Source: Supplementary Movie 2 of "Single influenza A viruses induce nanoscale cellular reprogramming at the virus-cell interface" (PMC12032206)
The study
The authors covalently fix fluorescently labelled, otherwise unmodified influenza A virus particles (strain PR8) to coated glass, let live human A549 lung epithelial cells settle on top, and use super-resolution and TIRF microscopy to study the contact between virus and plasma membrane. The immobilized virus cannot be taken up by the cell.

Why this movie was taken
It is one of two similar movies following the receptor EGFR around a single virus. The live A549 cell expresses EGFR tagged with the photoactivatable protein mEos3.2. Single molecules were localized by PALM (30 ms camera frames) and rendered in 6 s time bins, so each image pools localizations from one bin, not a direct snapshot. Magenta marks the position of the labelled virus; the grey-white signal is presumably EGFR-mEos3.2 (colour not stated). Single panel; printed clock runs from 0 to 144 s; the file repeats some frames. Scale bar 1 µm.

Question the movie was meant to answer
How are EGFR localizations distributed at and around the virus, and does this distribution change over time?

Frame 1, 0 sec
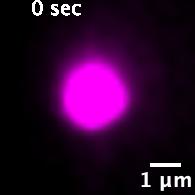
A single influenza A particle, covalently fixed to the glass, lies beneath the ventral plasma membrane of a living A549 lung epithelial cell. PR8 virions are known to be roughly 100 nm across and studded with haemagglutinin, which binds sialic acid on cell-surface glycans. Each bond is weak, so attachment depends on many bonds at once, while viral neuraminidase can cut them. EGFR is a sialylated, laterally mobile receptor that other work links to influenza uptake. It could therefore be held directly by haemagglutinin, be held indirectly through a local membrane domain, or simply diffuse past. Because the anchored virus cannot be internalized, the contact should persist, and the movie can ask whether EGFR localizations concentrate there and whether those sites last or shift.

At clock zero the frame establishes only where the virus is. Its label forms one spot about 2 µm wide, far broader than a virion, so the spot marks a position rather than the contact area; blur and display saturation probably explain the width. No distinct EGFR-mEos3.2 localizations are visible on or around it. That does not mean the membrane lacks receptor: PALM detects only photoactivated molecules, and this first image may precede any rendered localizations. EGFR's starting distribution is still unknown.

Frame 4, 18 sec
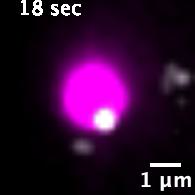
EGFR is now detected in the ventral membrane as a few discrete foci, the strongest of them beside the virus. This focus lies about 0.8 µm from the centre of the virus label, inside its blurred outline but well outside the footprint expected for a 100 nm virion. It is therefore near the particle rather than demonstrably bound by haemagglutinin. Weaker EGFR signal lies roughly 1.7 and 2.8 µm from the centre, so receptor is not restricted to the virus.

The foci are absent through 12 s and appear together at 18 s, which fits the onset of mEos3.2 photoactivation or detection better than sudden recruitment of receptor. The bright focus packs many localizations into a compact patch within one 6 s bin. EGFR is probably slowed there, perhaps by a nanodomain, cytoskeletal confinement or a clathrin-coated pit, although one slow, blinking molecule could look the same. Whether signal returns to this site will help separate a stable domain from a chance detection.

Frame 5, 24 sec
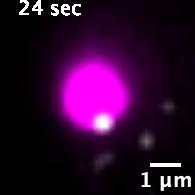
EGFR is detected again at the site beside the virus, while its other detections have turned over. The strong focus remains within about 0.1 µm of its earlier position, slightly smaller and still roughly 0.9 µm from the centre of the virus label. In other cells, freely diffusing EGFR typically spreads over a micrometre or more in 6 s, so the receptor here is probably confined or repeatedly captured. Recurrence across two bins makes a brief chance detection less likely, although a long-lived or blinking mEos3.2 molecule remains possible. The smaller spot may simply contain fewer localizations, and the slight shift is too small to establish that a domain moved.

Away from the virus, the 18 s foci are gone and weaker ones appear at new places 2.1–2.4 µm from its centre, one of them elongated. These probably report mobile or newly photoactivated receptors, and cannot be linked as tracks. The contrast favours a lasting EGFR site near the virus, but does not show that the virus created it.

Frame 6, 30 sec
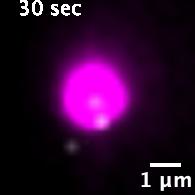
EGFR is now detected almost over the virus itself for the first time, while the site beside it persists with fewer localizations. The new weak focus lies about 0.2 µm from the centre of the virus label, close enough, given the uncertainty of that centre, for a receptor at or next to the contact. Haemagglutinin could be holding it there through sialic acid, but one dim focus in one bin could equally be a receptor passing by. No EGFR focus was detected at this place at 18 or 24 s, so the molecule either moved in or was newly activated.

The neighbouring site stays within about 0.1 µm of its previous position, now for a third bin. In other work, mEos3.2 blinks with cycles of several seconds (PMC7536177), so one molecule could bridge neighbouring bins. Several confined receptors, or one site repeatedly occupied, nevertheless seem more likely: in unstimulated A549 cells, EGFR nanodomains can last 2-4 minutes (PMC7371231). The dimming may reflect bleaching or departure. The distant foci turn over again, leaving one new detection about 1.8 µm away; nothing shows receptor moving from one site to another.

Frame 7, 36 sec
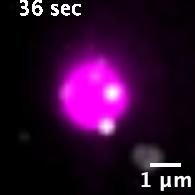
EGFR now occupies several places around the virus, with two strong foci. A new compact one has appeared about 0.6 µm from the centre of the virus label, too far out for direct contact with a roughly 100 nm virion there. The receptor detected almost over the virus at 30 s is not detected again, which favours a passing or briefly held molecule, although bleaching or a dark state would look the same.

The neighbouring site brightens again in its fourth bin, so its dimming was not lasting loss. New photoactivation or arriving receptors probably replenished it. Its centre now lies about 0.2 µm farther out, roughly 1.1 µm from the virus, so either a confining domain is drifting or another receptor has been caught nearby.

Weaker EGFR foci appear on other sides, about 0.6, 0.9 and 1.1 µm from the centre, so receptor is detected on several sides of the virus in this bin. About 2.6 µm away, EGFR forms a dim, two-lobed patch nearly 1 µm wide, probably a mobile receptor or two adjacent ones. Confinement looks tighter near the virus, but one bin cannot establish that.

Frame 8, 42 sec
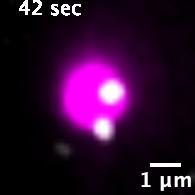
EGFR is now concentrated at the same two sites near the virus, and both have gained signal. The inner focus returns about 0.5 µm from the centre of the virus label, shifted by less than 0.1 µm but widened from roughly 0.5 to 0.8 µm, so it was not a one-bin detection. The outer site persists for a fifth bin, larger and slightly elongated, about 0.15 µm from its last position and roughly 1.1 µm out.

A general rise in photoactivation should also have brightened EGFR elsewhere, yet the two-lobed patch and the weak signals around the label are gone, leaving mainly one dim new focus 2 µm away. Local trapping, with localizations piling up from slow or newly arrived receptors, is therefore more likely, though sparse sampling leaves chance possible and wider spots may partly reflect display saturation.

The sites lie about 1.2 µm apart, so one 100 nm virion cannot touch both, even if the channels are misaligned. At least one probably reflects a membrane domain or clathrin structure.

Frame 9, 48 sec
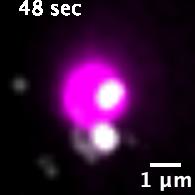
EGFR stays concentrated at both sites near the virus, but they now behave differently. The inner site remains about 0.5 µm from the centre of the virus label, slightly elongated and shifted by only about 0.1 µm. The outer site, in its sixth bin, has widened to nearly 0.9 µm and its centre has moved about 0.3 µm outward, to roughly 1.4 µm from the virus.

Since 18 s the outer site has moved about 0.6 µm, mostly outward, which favours a slowly drifting confinement zone over a fixed one. Successive captures of receptor at neighbouring spots could look the same. Either way, stable tethering to the immobilized virion is now unlikely for this site; the inner site remains the better candidate for virus-associated trapping.

A dim, curved trail of EGFR beside the outer site probably pools positions of mobile receptors. Weak detections also appear 2–3 µm away, so increased photoactivation may contribute to the brightening this time.

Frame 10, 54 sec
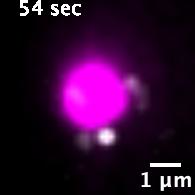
EGFR is no longer detected at the inner site, although the outer site persists for a seventh bin. The inner focus was strong for three bins (36–48 s) and vanished within one. Such an abrupt loss suggests that only a few molecules supplied it, and they probably bleached, went dark or escaped. Internalization in a clathrin-coated vesicle is also possible. This weakens my earlier view of it as the better candidate for virus-associated trapping, unless signal returns.

The outer focus has shrunk from nearly 0.9 to about 0.5 µm but moved less than 0.1 µm, remaining about 1.4 µm from the virus. Its outward drift has therefore paused, consistent with a persistent confinement zone. Beside it, a dim patch remains where the curved trail was.

Receptor near the virus has not disappeared altogether. A faint EGFR patch lies about 0.6 µm from the centre of the label, on the side opposite the lost site. A new faint trail, about 1 µm long, lies just outside the label on the same side as the lost site, probably from mobile receptor; it cannot be traced to that site. Distant foci have nearly disappeared, so fewer activated molecules overall may contribute to these changes.

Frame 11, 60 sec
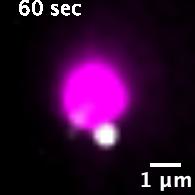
EGFR continues to accumulate at the outer site while becoming sparse almost everywhere else. In its eighth bin the focus has brightened and widened from about 0.5 to 0.7 µm. Its centre moved less than 0.1 µm and stays about 1.3 µm from the virus, so the earlier drift has stalled for three bins. A general rise in photoactivation would not explain this, because the trail beyond the virus label and the patch beside the focus have both gone. More likely, receptors are held or repeatedly captured in a confinement zone, possibly a clathrin-coated structure, though one cluster of slow molecules remains possible.

Nearer the virus, weak EGFR signal forms a patch about 0.9 µm from the label's centre, with a faint extension outward, probably from mobile receptor. It lies about 0.8 µm from the faint patch seen at 54 s, which is no longer detected, so the two do not suggest stable capture.

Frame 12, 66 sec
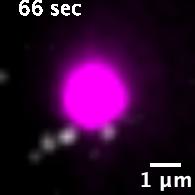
EGFR at the long-lived outer site drops sharply while receptor appears along a new path leading away from the virus. The outer site is still detected in its ninth bin, only about 0.1 µm from its last position and 1.3 µm from the virus, but it has shrunk to roughly 0.5 µm and dimmed strongly. Because EGFR signal rises elsewhere, a general fall in photoactivation is unlikely to explain this. Bleaching or escape of a few molecules that dominated the site is more likely, and the site recovered from a similar dimming at 30 s.

On another side of the virus, three foci about 0.6–0.7 µm apart form a chain 1.6–2.8 µm from its centre, weakening outward. The innermost lies within about 0.2 µm of the faint extension seen at 60 s, whose patch has disappeared. One receptor pausing between brief moves could produce this, at a speed plausible for membrane EGFR, but so could separate molecules, and pooling hides direction. EGFR is no longer clearly detected within the virus label, so capture there remains unsupported.

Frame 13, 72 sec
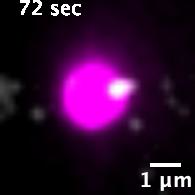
EGFR is no longer detected at the long-lived outer site after nine bins, while a strong concentration returns close to where the inner site was. The outer loss follows the sharp dimming at 66 s. Bleaching or escape of a few remaining receptors could explain it, as could disassembly or internalization of a clathrin structure.

The strong focus lies about 0.8 µm from the centre of the virus label and extends outward over roughly 0.9 µm, so haemagglutinin on a 100 nm virion there is unlikely to hold most of it. It sits only about 0.3–0.4 µm outward from the inner site of 36–48 s, which was empty for three bins. EGFR may therefore be slowed again by the same membrane domain, although independent activation nearby is possible and one bin cannot show persistence. It is about 1.5 µm from the lost outer site, so receptors could also have diffused across.

The three-focus chain has vanished, which fits transient passage. Farther out, EGFR appears in scattered weak foci, a faint curved trail and a broad patch about 3 µm away, so activation may have risen generally. Receptor hot spots near the virus thus empty and refill rather than staying continuously occupied.

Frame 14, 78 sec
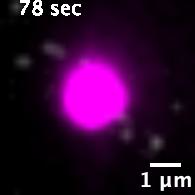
EGFR near the virus is now detected only as weak, scattered foci, with no strong concentration anywhere. The bright patch of 72 s, about 0.8 µm from the centre of the virus label, is gone within one bin. It was therefore a brief burst, probably from one or a few slowed receptors that bleached, went dark or escaped. The site it shares, approximately, with the inner focus of 36–48 s is empty again, and nothing is detected over the particle, so capture by haemagglutinin is not supported in this bin. The strong outer site has not recovered either.

Just outside the label, EGFR forms a faint pair about 1.1 and 1.7 µm from its centre. The farther one lies about 0.5 µm from a weak focus seen at 72 s, so a receptor may have shifted slightly, or another was activated nearby. The faint curved trail and broad distant patch have been replaced by foci at 2.0–2.7 µm, one elongated. Because detections continue around the virus, the loss of strong foci suggests less local confinement rather than a complete halt in photoactivation, though few molecules are being sampled.

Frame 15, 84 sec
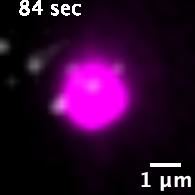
EGFR is detected around the virus again, at a new set of positions. A compact focus lies almost over the particle, about 0.3 µm from the centre of the virus label. Only at 30 s was a separate focus detected closer, so this is again a candidate for capture by haemagglutinin, although the offset still exceeds a virion's radius and one bin cannot separate holding from passage. Three more foci lie about 1.2 µm out, the strongest partly overlapping the label's edge; these are too far out for direct contact.

The pair of 78 s has vanished from the opposite side. Farther out, a focus 2.1 µm away trails a faint tail about 1 µm long that crosses the position of the elongated focus at 78 s. A receptor probably moved along this path and paused, but its direction cannot be read.

This rebound within 6 s makes my reading of reduced confinement at 78 s doubtful; sparse sampling explains that lull better.

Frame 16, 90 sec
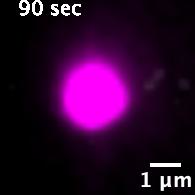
EGFR is no longer detected at or beside the virus, and the few localizations in this bin lie elsewhere in the membrane. The focus almost over the particle at 84 s lasted one bin, as at 30 s, so there is still no evidence of lasting capture by haemagglutinin. The receptor may have left, bleached or gone dark. The three foci about 1.2 µm out and the farther focus with its tail have also vanished, so the loss was not specific to the contact and probably reflects low sampling.

On the other side of the virus, EGFR forms a dim, joined pair 1.8 and 2.2 µm from its centre, perhaps one receptor pausing twice or two separate molecules, with a third weak focus about 2.9 µm out on the same side. Opposite them, a barely detectable focus 2.7 µm away lies within about 0.2 µm of a brighter one at 84 s. If this is real repeated occupancy, brief confinement also occurs far from the virus.

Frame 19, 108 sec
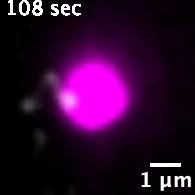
EGFR signal stays sparse around the virus until a burst at 108 s, when several foci appear on one side of it. At 96 and 102 s, a weak focus outside the virus label lies first about 1.8 and then 1.6 µm from its centre. A slow receptor may have approached by 0.3 µm, but a second molecule fits equally well.

At 108 s the strongest focus lies about 0.8 µm from the centre, inside the blurred label yet too far out for haemagglutinin on a roughly 100 nm virion there to hold it. Faint bridges connect it to foci 1.5 and 2.2 µm out, along a path about 2 µm long. One receptor alternating between brief confinement and free diffusion could draw this within 6 s, in either direction, as could several molecules. A separate patch lies 2.2 µm away, so activation may also have risen.

Of the weak distant foci of 90 s, the barely detectable one is not seen again. The one 2.9 µm out may return at 96 s, about 0.4 µm away, and then goes; any confinement that far from the virus was loose and brief.

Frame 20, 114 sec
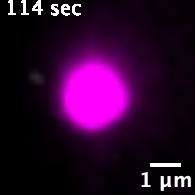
EGFR's burst beside the virus gives no signal in the next 6 s bin, so no lasting receptor site is detected there. The strong focus about 0.8 µm from the centre of the virus label is gone, as are its bridges, both connected outer foci and the separate patch. Because all were lost together, falling mEos3.2 activation, bleaching or dark states probably contributed, and the loss alone does not show that receptor left. If one receptor drew the whole path at 108 s, losing that single molecule would also explain much of the change.

One weak EGFR focus remains clear, about 2 µm from the centre. It lies 0.5 µm outward from the middle focus of the earlier path, so the same receptor may have moved away, but a newly activated one fits equally well. Nothing is detected over the particle. As at 72–78 s, receptor concentrates near the virus only briefly, unlike the nine-bin site seen earlier.

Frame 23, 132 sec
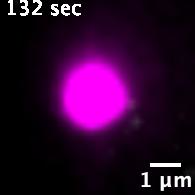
EGFR keeps changing position around the virus, and none is detected over the contact between 120 and 132 s. At 120 s, it forms a faint curved patch about 1.75 µm from the centre of the virus label. At 126 s, a two-lobed patch lies 2.6–3 µm out on the same side, its nearer lobe about 0.8 µm farther from the virus, and a separate weak focus lies 2.5 µm out. A receptor may have diffused outward and paused twice, but newly activated molecules fit equally well. The focus seen at 114 s is gone, and a weak one about 1.2 µm beyond it at 120 s allows the same two readings.

By 132 s these signals have vanished. EGFR instead appears on another side as two weak foci about 1.2 and 1.6 µm from the centre, with fainter detections farther out. Even the nearest is too far out for haemagglutinin on a 100 nm virion to hold it. Passing receptors, sparsely sampled, explain this interval best; unactivated receptor at the contact would remain invisible.

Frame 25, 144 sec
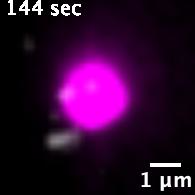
EGFR returns to the virus at 144 s, with localizations over and beside it after a bin in which they lay outside. At 138 s the weak pair of 132 s is gone, and receptor appears on the opposite side: a dim, two-lobed patch about 2 µm from the centre of the virus label and weaker foci 1.3 and 2.1 µm out. The patch overlies the weak focus of 114 s to within about 0.1 µm, so that place may be revisited. By 144 s these have turned over. A faint focus lies about 0.3 µm from the centre, and a stronger one about 0.9 µm out. Receptors may have diffused inward, but independent activation fits too.

The brightest patch, 1.9 µm out and over 1 µm long, is probably slowed or wandering EGFR, beyond the contact.

Only the inner focus is a candidate for haemagglutinin capture, as at 30 and 84 s. It falls within about 0.1 µm of the 84 s focus, so receptor may visit the same spot a minute apart, though each visit so far has been too brief to show holding. Up to now EGFR has repeatedly visited the virus, but its longest-lasting site lay beside the particle and drifted.

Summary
An influenza particle fixed beneath a living A549 cell offers the membrane a lasting, multivalent haemagglutinin surface, while EGFR-mEos3.2 diffuses and slows in that membrane. No receptor was detected until 18 s, probably the onset of activation or detection. One concentrated EGFR site beside the virus recurred through nine bins (18–66 s), shifting from about 0.8 to 1.4 µm from the label's centre by 48 s before fading. A second site, about 0.5–0.6 µm out, was strong from 36 to 48 s and refilled roughly 0.3 µm away at 72 s. After a sparse interval, the movie continues beyond 144 s to 282 s. EGFR then forms an elongated trace about 0.4 µm from the centre at 192 s, a chain running outward to about 1.8 µm at 210 s and a broad patch over the particle at 252 s. At 258–270 s a strong focus reappears 0.4–0.6 µm out, within 0.1–0.3 µm of the second site. At 264 s an arm reaches outward from it; at 276 s only a focus at the label's edge remains on that side, and at 282 s a strong focus is back about 0.2 µm from the 36 s position. The system therefore shows EGFR domains beside the virus that empty and refill, without demonstrated haemagglutinin capture.

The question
The distribution is uneven and changes between nearly all 6 s bins, but certain places are used again. EGFR is visible over the particle at 30, 84 and 144 s and several times from 168 s onward. Averaged over 18–282 s, EGFR signal within 1 µm of the centre is about 4–5 times that at 1.5–2.2 µm, and higher in 27 of 45 bins. Seven bins supply more than half of the inner signal, and the companion movie shows a smaller excess in only 17 of 45 bins. Virus-specific enrichment thus remains unproven without a virus-free field. The virus label does not mask EGFR; sparse activation limits detection. Refilling fits exchange of receptors between the virus region and surrounding membrane, but new activation and blinking could contribute, and pooled bins cannot follow a molecule. The label is also broader than one virion, so the exact contact is uncertain.

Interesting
First, receptor returns to the 0.5–0.8 µm site over about four minutes (36–48, 72, 258–270 and 282 s). In unstimulated A549 cells, EGFR nanodomains average about 140 s and can last 2–4 minutes (PMC7371231), so a pre-existing domain could act here without capture by virus. Confidence is moderate to low: when the bins were shuffled in position but their persistence kept, comparable overlap was not rare. Virus-free fields and cholesterol or actin disruption would test it.

Second, the long-lived outer site shifted about 0.6 µm in 30 s. Treated as random motion, that is roughly 0.003 µm²/s, within the confined class of EGFR measured in A549 cells (below 0.05 µm²/s; PMC7371231). A mobile confinement zone is plausible, with moderate confidence; successive captures could mimic it. Imaging clathrin or actin alongside would help.

Third, the chains at 66, 108 and 210 s suggest receptors alternating between pauses and faster movement. Confidence is low to moderate, since several molecules fit equally well. In a similar assay with bat influenza virus, its receptor MHCII was confined above immobilized particles, but barely so near PR8, which does not use MHCII (PMC12032283). Tracks from the original 30 ms frames, with and without sialidase, could show whether EGFR behaves comparably.

